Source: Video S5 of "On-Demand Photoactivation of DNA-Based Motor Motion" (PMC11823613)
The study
Cell-free, no organism. The motors are 5 µm silica beads covered with DNA "legs" complementary to RNA "fuel" on a gold-coated chip. RNase H in the buffer cuts RNA only when it is paired with DNA. The fuel is covered by a photocleavable blocking RNA strand that 375 nm UV light can cut. The authors test whether UV patterning can control bead motion.

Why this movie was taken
It tests a patterned shape more complex than a straight line. Thunderbolt shapes were drawn with UV on the chip, with beads and RNase H present. Three stacked panels: brightfield (top, beads as ringed discs), Cy3 fluorescence (middle, red), merge (bottom). Cy3 is on the RNA fuel and is quenched by BHQ2 on the blocker, so signal reports unblocked fuel still on the surface; it can also fall by photobleaching. 100× objective, one image per 10 s, clock 00:00 to 40:00 (min:s). The scale bar is unlabelled in the frames; the matching figure uses 5 µm.

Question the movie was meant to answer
How do the beads move relative to the UV-drawn shapes, and how does the Cy3 signal change over time?

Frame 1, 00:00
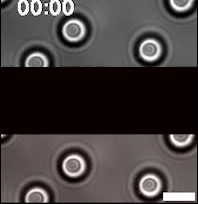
The system is a cell-free rolling motor: silica beads whose many DNA legs pair with RNA fuel anchored on the gold chip. Once a leg has paired, RNase H cuts the RNA strand of that hybrid and frees the leg to bind fresh fuel nearby. In related motors, this burnt-bridge cycle biases a bead away from the fuel it has consumed and makes it roll. Here the fuel begins capped by a photocleavable blocker. Because the blocker is itself RNA, the capped duplex should resist RNase H, so the enzyme can be present without spending the fuel. UV should break the blocker and expose fuel only where the thunderbolts are drawn; the test is whether beads move on and follow those shapes, including their corners.

The chip now appears to be in its blocked state: Cy3 is uniformly dark, with no thunderbolt, as expected if BHQ2 still quenches the dye. A little open fuel below the display threshold cannot be excluded. Two beads lie fully in view and others are cut by the edges, all well separated and sharply ringed, consistent with resting near the surface. They are probably idle for lack of accessible fuel, but one frame cannot show whether they are bound or moving.

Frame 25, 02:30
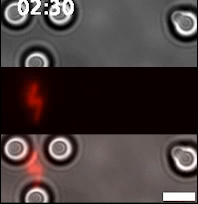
UV has now exposed a patch of fuel. Between 02:10 and 02:30 a sharply bounded Cy3 thunderbolt, about 7 µm long if the bar is 5 µm, appears on an otherwise dark chip, as expected if the photocleaved blocker fragments leave and take BHQ2 with them. Clean edges suggest the open fuel stays anchored where it was lit.

The beads were not idle before this, as I had guessed: two crossed the field and left within a minute or so, and others wandered in. With no detectable open fuel, this is probably Brownian motion of unbound beads just above the surface, with steps near 1.1 µm per 10 s. The free beads also share a weak net drift of roughly 0.5 µm per 10 s, clearest in the first minute, so a slight chip tilt or flow probably acts on them even before any fuel is open. The lowest bead never moved, so it was held before UV, perhaps nonspecifically.

Three beads now flank the bolt. A sphere touches the chip only beneath its centre, and these centres lie off the pattern, so neither leg–fuel binding nor rolling is shown yet. The upper-left bead's approach is within its earlier wandering.

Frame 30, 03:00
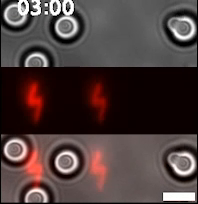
The chip now carries a second patch of open fuel, so the patterning is sequential. About 10 µm from the first thunderbolt, a matching one appears faintly at 02:50 and is clearly formed by 03:00, while the gap between them stays dark. The first bolt brightens mainly by 02:40 and then holds, so unblocking takes tens of seconds. Either the UV dose is still building up, or cut blocker fragments take time to melt off and carry BHQ2 away; the movie cannot separate these.

RNase H has not visibly eroded the open fuel, and neither bolt shows a dark track. The bead beside the first bolt moves about 2.4 µm down and away from it, into the blocked gap, most of it by 02:50. The bead with the attached knob shifts a little under 1 µm, also mainly down the long axis of the bolts and far from either one. Neither bead is heading for fuel, so both movements are probably still diffusion plus the weak drift seen before UV. The lowest bead stays fixed, which argues against stage drift.

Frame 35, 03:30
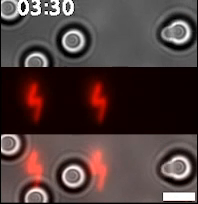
The second thunderbolt completes its unblocking: its Cy3 climbs through 03:10 and nearly matches the first bolt by about 03:20, so both patches probably now expose similar amounts of fuel. Their edges stay sharp and the first bolt holds its signal, so neither RNase H nor bleaching has removed a visible amount of fuel. No third patch has opened.

The beads still do not use that fuel. The upper-left bead drifts about 1.5 µm away from the first bolt. The gap bead nears the second bolt, then slips about 1.6 µm along the blocked gap after 03:20, its centre never reaching the pattern. The knobbed bead shows rotation as well: its knob swings one way, partly back, then onward. Steps of about 1 µm and swings of tens of degrees per 10 s fit thermal motion of a free 5 µm sphere near a wall, and many bound legs would probably suppress this spinning. The lowest bead, still for over three minutes, hops about 0.7 µm at 03:20 and is back by 03:30, so whatever held it is loosening.

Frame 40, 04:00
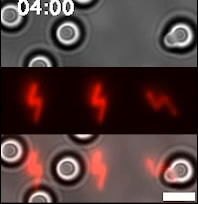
UV now opens a third patch of fuel. A tilted thunderbolt, again about 10 µm along, is barely visible at 03:50 and clear but still dimmer than its neighbours at 04:00, repeating the gradual loss of quenching seen before. The first two bolts hold their Cy3, so neither RNase H nor bleaching has visibly spent their fuel.

The third bolt opens partly beneath the knobbed bead's outline, making this bead the best placed to engage. Its centre, however, is still roughly 1.5 µm off the pattern. Its knob swung about 25° by 03:40, before this fuel appeared, so that turn cannot be rolling on it.

The lowest bead, which hopped and returned at 03:20, now shifts back and forth repeatedly, ending about 0.8 µm further from the first bolt, so its hold was loose or temporary. The gap bead moves about 1.5 µm back toward mid-gap, the upper-left bead drifts differently, and another bead enters. With the bolts stationary, these uncoordinated movements fit diffusion rather than stage drift or fuel-driven motion.

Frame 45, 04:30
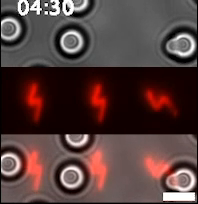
The beads again share a direction, as they did in the first minute, so diffusion alone does not describe them. All four remaining visible beads shift about 1.5–2.2 µm the same way, roughly along the long axes of the first two bolts, and the lowest bead has almost left the field by 04:20. The bolts stay put, so the stage has not drifted. Because beads over blocked fuel move too, and beads drifted this way before any fuel was open, a weak flow or slight chip tilt, superimposed on Brownian motion, explains this better than RNase H-driven rolling.

The third patch keeps unblocking, its main body nearing the first two bolts, which hold their Cy3. The tip of the limb beneath the knobbed bead instead reaches only about half the Cy3 of the matching tips and looks slightly fainter by 04:30. RNase H might be cutting leg-bound fuel there, but the bead could also be distorting the light, and its centre is still about 1 µm off the pattern. Its knob swings roughly 20°, so firm multivalent binding seems unlikely. A dark track persisting after the bead leaves would favour cleavage.

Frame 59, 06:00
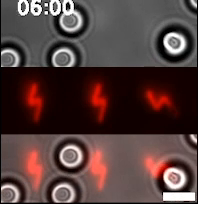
The knobbed bead now reaches open fuel, making it the first plausible motor candidate. It lingers outside the third thunderbolt until about 05:30, then moves roughly 1.4 µm inward, bringing its centre over the dim limb, where legs can pair with exposed RNA. Its knob foreshortens and ends almost in line with the bead's centre, so the bead has turned about an axis in the chip plane. Rolling would do that, but so would a thermal tumble.

Meanwhile the other beads resume a shared drift: from about 05:10 to 05:50 both gap beads shift 2–4 µm along the blocked chip. The knobbed bead does not follow, hinting that fuel is capturing it, though a diffusive step of this size is still possible.

The limb beneath it fades further while the first two bolts hold nearly steady. Local RNase H cleavage fits, but much of the dimming preceded centre contact, so optical distortion by the bead remains a strong alternative.

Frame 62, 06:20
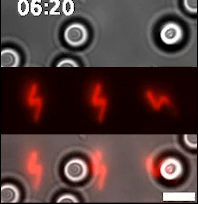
The knobbed bead now moves along open fuel, making it a stronger motor candidate. Its centre shifts about 1.6 µm up the dim limb toward the third bolt's inner corner, roughly 1 µm of it by 06:10. Unequal leg pairing could bias it this way, with RNase H releasing legs behind and brighter fuel binding them ahead. Its surface features reorient by tens of degrees, so it is still turning, though not clearly in step with rolling.

Drift does not explain this step: the two gap beads move about 2 µm the opposite way over blocked chip, while the lower-left bead stays put. The gap beads move unevenly, consistent with Brownian motion plus a weak flow or tilt. A chance step by the knobbed bead remains possible.

The upper part of the limb, which had unblocked as brightly as the matching limbs of the other bolts, loses about a quarter of its Cy3 in these 20 s as the bead passes, against about 2% on the first bolt. Poor unblocking cannot explain that loss, and the corner stays fairly bright although the bead now overlies it, which weakens simple optical dimming. Both favour cleavage. Only the limb's tip, dim from the start, may have been left poorly unblocked by a bead disturbing the UV.

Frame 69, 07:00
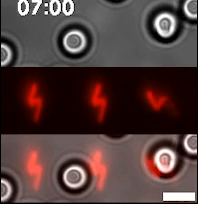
The knobbed bead keeps advancing while the fuel behind it stays dark, the best support yet for an RNase H-powered burnt-bridge motor. It moves about 1.7 µm in steps near 0.6 µm per 10 s, crossing the third bolt's inner corner by about 06:50; by 07:00 its centre lies at or just past the bolt's edge. The upper limb it has crossed is down to about half its earlier peak Cy3, and the inner corner loses about a quarter as the bead passes, while the first bolt changes by only 1–2%. The limb tip, now outside the bead's outline, does not recover, so shading alone no longer explains it. Both the upper limb and the corner had brightened well beforehand, so cleavage fits their loss better than poor unblocking, which remains possible only for the tip.

The knob swings progressively toward the bead's trailing side from 06:40. Rolling would do this if the knob is on the underside, but its height is unknown.

The gap bead and upper-right bead move roughly 1 µm the opposite way, so shared drift is not carrying the motor candidate. Since its centre is leaving open fuel, the bolt is not strictly guiding it: residual leg binding or diffusion may dominate.

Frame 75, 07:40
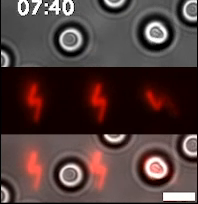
The knobbed bead turns back onto open fuel, and the fuel it crosses dims, strengthening the case for an RNase H-driven motor. After edging further out until 07:10, to only about 0.5 µm beyond the pattern, it moves about 2 µm across the third bolt in steps of 0.6–0.8 µm. By 07:40 its centre lies between the inner corner and the still-bright outer arm. The inner corner loses about 40% of its Cy3 and the shoulder joining it to the arm about 20%, in step with this passage.

Both had been bright, so poor UV unblocking cannot explain their loss. The outer arm loses only about 5% beneath the same bead, which argues against simple shading, and the first two bolts lose only 2–3%, too little for bleaching to explain it. Cleavage of leg-bound RNA fits best, probably biasing the bead toward unspent fuel. My earlier suggestion that the bead was leaving the pattern was premature.

The knob swings by tens of degrees within the chip plane, so the bead pivots as well as any rolling it does. Two other beads move about 1 µm in a broadly similar direction while the gap bead does not, so drift or diffusion may contribute.

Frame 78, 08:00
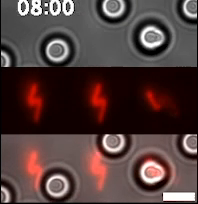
The knobbed bead keeps spending the third bolt's fuel, still the best sign of RNase H cutting leg-bound RNA. It moves about 1 µm, mostly after 07:50, crossing the outer arm so that its centre now sits near the arm's far edge. The short stub that joined this arm to the inner corner fades as the bead passes, leaving little more than one bright bar. The arm is still mostly lit; perhaps contact was too brief to cut much of it.

The bead goes across the arm rather than along it, so the pattern supplies fuel without strictly guiding direction. Its knob swings roughly 30–40°, so any leg binding still lets it pivot.

Drift may have helped: the gap bead shifts about 2.7 µm in a similar direction over blocked chip, and the top bead about 1.5 µm, though the two side beads hardly move. With no centres on them, the first two bolts hold their Cy3, so fuel loss remains local to the knobbed bead.

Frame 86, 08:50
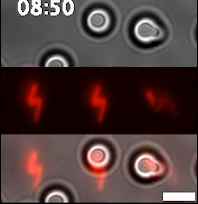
The knobbed bead now burns the outer arm of the third bolt, strengthening the case for an RNase H-driven motor. It first slips about 0.9 µm to the arm's far side by 08:20, then from 08:30 turns and travels alongside the arm toward its still-bright tip. Behind it the arm's inner half loses nearly half its Cy3, so the fuel spared at 08:00 probably just needed longer contact. Its centre ends slightly off the pattern, so edge legs or diffusion may contribute. The knob comes more into profile, so the bead is still turning.

This late advance runs against a shared drift: the gap and upper-right beads move about 2–4 µm the opposite way over blocked chip.

The top bead is carried about 2 µm by 08:20, then slows to roughly 0.5 µm per 10 s once its centre reaches the second bolt's upper arm at about 08:30. Leg–fuel capture would explain this, making it a second motor candidate. That arm loses about a quarter of its Cy3 within 30–40 s of the bead's arrival, whereas the bead-free first bolt loses only 3–4%, so fuel cleavage seems to start as soon as the bead engages.

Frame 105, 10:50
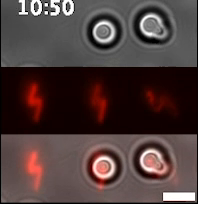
The former top bead now behaves as a second motor, and it is the first to follow a bend in its track. From 08:50 to 10:10 it travels about 2.4 µm down the second bolt's upper limb to the corner. It then turns and crosses the middle segment by about 1.4 µm, so its centre lies near the junction with the lower limb. The upper limb and first corner dim behind it while the lower limb stays brighter, as expected if RNase H cuts leg-bound RNA and unspent fuel draws the bead onward. At about 0.3 µm per 10 s it moves more slowly and steadily than earlier free beads.

Drift may have helped the descent, since the gap bead leaves the field in the same direction, but it does not explain the turn. A chance turn remains possible.

The knobbed bead edges about 1 µm back onto the third bolt's outer arm, whose remaining fuel dims and narrows; its knob swings, so it still pivots. The bead-free first bolt holds most of its Cy3, making bleaching a poor explanation.

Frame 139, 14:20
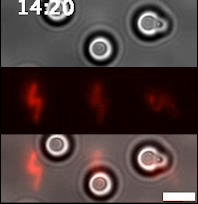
The second motor completes the turn noted earlier and runs down the second bolt's lower limb, spending fuel as it goes. It pauses near the junction until about 12:00, travels roughly 2.8 µm by 13:40 and reaches the end of the limb by 14:00, then backs up about 0.6 µm by 14:20. Its centre stays over or within about 0.2 µm of the bright pattern all the way. The lower limb, bright beforehand, loses more than half its Cy3 as the centre passes, consistent with RNase H cutting leg-bound RNA. The reversal at the tip fits a motor that finds no fresh fuel beyond the pattern, with legs still able to bind what is left behind it.

The upper limb, now clear of the bead, stays dim, so the loss is not shading. Residual Cy3 there suggests incomplete cleavage. The bead-free first bolt loses only about a tenth.

The knobbed bead moves only about 0.5 µm, its centre staying by the third bolt's outer tip, whose Cy3 fades; its knob swings about 30°.

A newcomer enters over blocked chip moving in the same direction as the second motor, so drift may have aided the descent. It later shifts about 2 µm sideways while that motor moves only about 0.5 µm, as expected if fuel restrains the motor.

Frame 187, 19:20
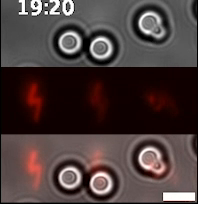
Both motor candidates have stalled and now behave as tethered beads. The second motor shifts only about 0.1 µm in five minutes on the second bolt's dim lower limb, and the knobbed bead about 0.2 µm at the third bolt's spent outer arm. With little open fuel in reach, rolling probably stops, while leftover leg–RNA pairs or nonspecific adhesion hold each bead.

The newcomer is a useful control. Over blocked chip it travels about 5.6 µm, most of it by 16:00, then slows as it meets the second motor by about 16:50 and stays beside it. The motor does not yield, which supports restraint rather than absence of drift. The knobbed bead still pivots, its knob swinging about 40° mainly between 16:50 and 17:40, so its hold probably rests on few attachments.

The second and third bolts fade slightly more, but so does the bead-free first bolt, so slow bleaching or bead-independent fuel loss may explain much of this later dimming.

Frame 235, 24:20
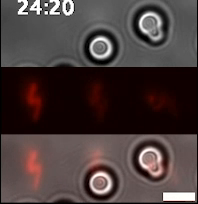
The two stalled motors stay held while an unbound neighbour leaves, the clearest contrast yet between beads on patterned fuel and beads over blocked chip. The second motor and the knobbed bead each shift no more than about 0.1 µm in five minutes. The newcomer slides around the second motor's flank mostly in two bursts, about 2.5 µm between 20:00 and 20:30 and about 2 µm between 22:00 and 22:20 after resting against it for over a minute, and has almost left the field by 23:00. It had therefore not stuck to the motor, and its departure does not drag the motor along. Its course matches the earlier drift, so flow or tilt with diffusion probably carries it.

The knobbed bead swings by about 15–20° at 19:20–19:30 and then stops pivoting: apart from a brief flicker at 19:50, its knob keeps the same bearing within about 3° to 24:20. Where thermal pivoting moved it by tens of degrees before, extra leg–RNA pairs or nonspecific contacts have probably locked its orientation.

Cy3 falls by about a fifth on all three bolts, including the bead-free first, which keeps its shape and stays brightest. Such proportionate loss fits bleaching or bead-independent fuel loss; with the motors parked, little further bead-driven cleavage is evident.

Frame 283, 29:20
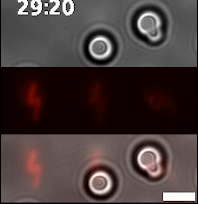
Both motors remain parked, and the knobbed bead stays nearly locked in orientation as well as position. Until about 28:40 its knob keeps the same bearing within a few degrees, apart from one swing of nearly 20° at 26:40 that reverses within 10 s; from 28:50 it begins to flip by 8–10° and back. Extra leg–RNA pairs or nonspecific adhesion probably hold it at more than one point, with enough slack for brief thermal twists. Its centre creeps about 0.2–0.3 µm and the second motor's about 0.1 µm, and the first bolt's image shifts by nearly 0.1 µm too, so much of this is residual stage drift. The last rim of the unbound newcomer is gone by 25:10, leaving the second motor in place.

Cy3 declines by about 15–20% on all three bolts, including the first, which no bead has worked over and which keeps its full zigzag and the highest signal. That shared loss fits bleaching or bead-independent fuel loss. The lasting deficit on the two visited bolts still fits earlier RNase H cleavage under the beads. Their faint remaining Cy3 suggests some fuel persists, but perhaps too sparse or out of reach to power rolling.

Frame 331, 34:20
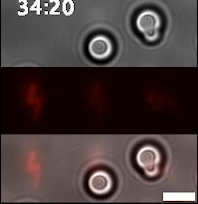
Both motors stay parked, and the knobbed bead pivots only within a narrow range. Its knob flips by roughly 10° between two preferred bearings, for example away at 31:50 and back by 32:00, then away from 32:50 to 33:40, while its centre creeps only about 0.1–0.2 µm. A small, reversing swing without travel fits thermal twisting about a limited set of leg–RNA pairs or nonspecific contacts better than fuel-driven rolling. The second motor moves only about 0.1 µm, close to measurement error, and being round and unmarked, it could be pivoting unseen.

Cy3 falls by about another fifth on all three bolts. The bead-free first keeps its zigzag and the highest signal, so this loss again fits bleaching or bead-independent fuel loss. The motors have not resumed movement despite faint Cy3 nearby, so the remaining fuel is probably too sparse or out of reach, although declining RNase H activity could also keep them held.

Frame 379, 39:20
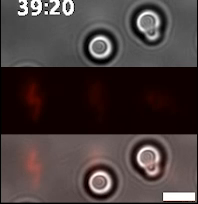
The two motors remain held on their spent fuel almost to the end of the movie, showing restrained thermal motion without renewed rolling. Each centre shifts by no more than about 0.1 µm in five minutes. The knobbed bead's knob keeps flipping back and forth by about 10–15°, several times between 34:20 and 39:20. This supports pivoting about a limited set of leg–RNA pairs or nonspecific contacts, because sustained rolling should carry the centre along.

Cy3 declines by about a fifth on all three thunderbolts, while the first, over which no bead has travelled, keeps its zigzag and remains brightest. Bleaching or bead-independent fuel loss probably continues, on top of the earlier local losses that fit RNase H cleavage beneath the beads. Overall, patterned fuel appears to have captured both beads and supported travel, including both bends of the second bolt, but not strict guidance on the third. Why they stopped remains unresolved: local fuel depletion, nonspecific adhesion and fading RNase H activity all fit.

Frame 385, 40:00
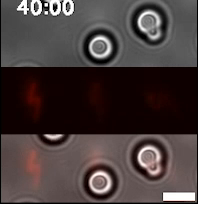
Both motors end the movie parked on their depleted tracks, while a bead off the pattern still travels. This newcomer enters over the blocked gap between the first and second thunderbolts from about 39:30 and advances roughly 2 µm in 30 s, slowing at the end. Its path matches the earlier drift, so flow or tilt plus diffusion probably carries it. With its centre off the pattern, there is no sign of fuel use.

Over the same interval the motors shift by 0.1 µm or less. Free beads still move at this late time, so attachment to the surface, by leftover leg–RNA pairs or nonspecific adhesion, explains the stop better than weakened drift. The knobbed bead's knob wobbles back and forth by several degrees, as expected of thermal pivoting rather than rolling.

Cy3 does not change beyond flicker in 40 s. The first bolt, which no bead has travelled over, still keeps its shape and highest signal, consistent with local RNase H cleavage on the visited bolts, though no enzyme-free control is shown here.

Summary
This cell-free motor depends on DNA legs pairing with exposed RNA fuel and RNase H cutting the paired RNA, so legs release and bind fresh fuel. UV exposed three thunderbolts of fuel in turn, from 02:20, 02:50 and 03:50, as the quenching blocker left and Cy3 rose over tens of seconds. Beads over blocked chip wandered about 1 µm per 10 s, with a weak shared drift present even before UV.

From about 05:30 the knobbed bead reached the third bolt. It crossed its segments by 08:00 and worked along the outer arm from 08:30, while fuel beneath and behind it dimmed. From about 08:20 a second bead reached the middle bolt. It descended the upper limb, turned, crossed the middle segment by 10:50 and ran down the lower limb to its end by 14:00.

Both then stalled and stayed held to 40:00, while unbound beads still passed. The bead-free first bolt also faded, keeping about 30% of its Cy3 at the end, but the visited bolts kept about 12%, most of the extra loss coming while beads moved over them.

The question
The movie answers it partly. Beads off the pattern drift through, whereas two beads are captured and each travels from one end of a bolt to the other. One follows the whole zigzag, including both bends, with its centre over the pattern (08:30–14:00). The other moves up its first limb against the shared drift (05:50–07:10), overshoots the corner by about 0.5 µm and cuts across segments (07:00–08:20), so the shape supplies fuel without strictly steering. No bead worked the first bolt.

Cy3 appears within tens of seconds of UV (02:20–04:30), then falls quickly where beads travel: between 04:30 and 14:20 the visited bolts lose over 60%, the bead-free one 30%. Once the motors stop, all three fade at similar rates to 40:00, as bleaching or another bead-independent loss would give. Without an enzyme-free control here, and with drift present and only two motors, RNase H-driven guidance is supported but not proven. The second motor's pace, about 30 nm/s on the bolt, lies within the 30–50 nm/s quoted for related DNA motors [PMC10891099].

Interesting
First, the limb tip under the knobbed bead reached only half the Cy3 of the matching tips, then lost over a quarter of it by 05:30, before the bead's centre arrived and while the knob overlay that limb. The knob may be a small leg-bearing particle cutting fuel itself, although light distorted by the bead could also explain it. Confidence is low. Fluorescent labelling of legs and imaging of knob height would test this.

Second, the stalled knobbed bead first pivots by tens of degrees with almost no travel, then locks at about 19:30 and holds its bearing within a few degrees until 28:40, with only brief swings afterwards. It probably gains attachments with time, with moderate confidence; whether these are leg–RNA pairs or nonspecific contacts is unknown. Adding DNase, fresh RNase H or a strand that displaces the legs should release only leg-held beads.

Third, faint Cy3 persists on visited bolts at 19:20 and 40:00, although the motors have stopped. The narrow contact beneath a sphere may miss fuel at the edges, or cleavage may be incomplete. In a related protease motor, weak binding to already cut substrate was proposed to cause stalling in visited regions [PMC10891099], which could also act here. Confidence is moderate. Varying line width and bead size, then adding free complementary DNA with RNase H, would show whether intact fuel remains.

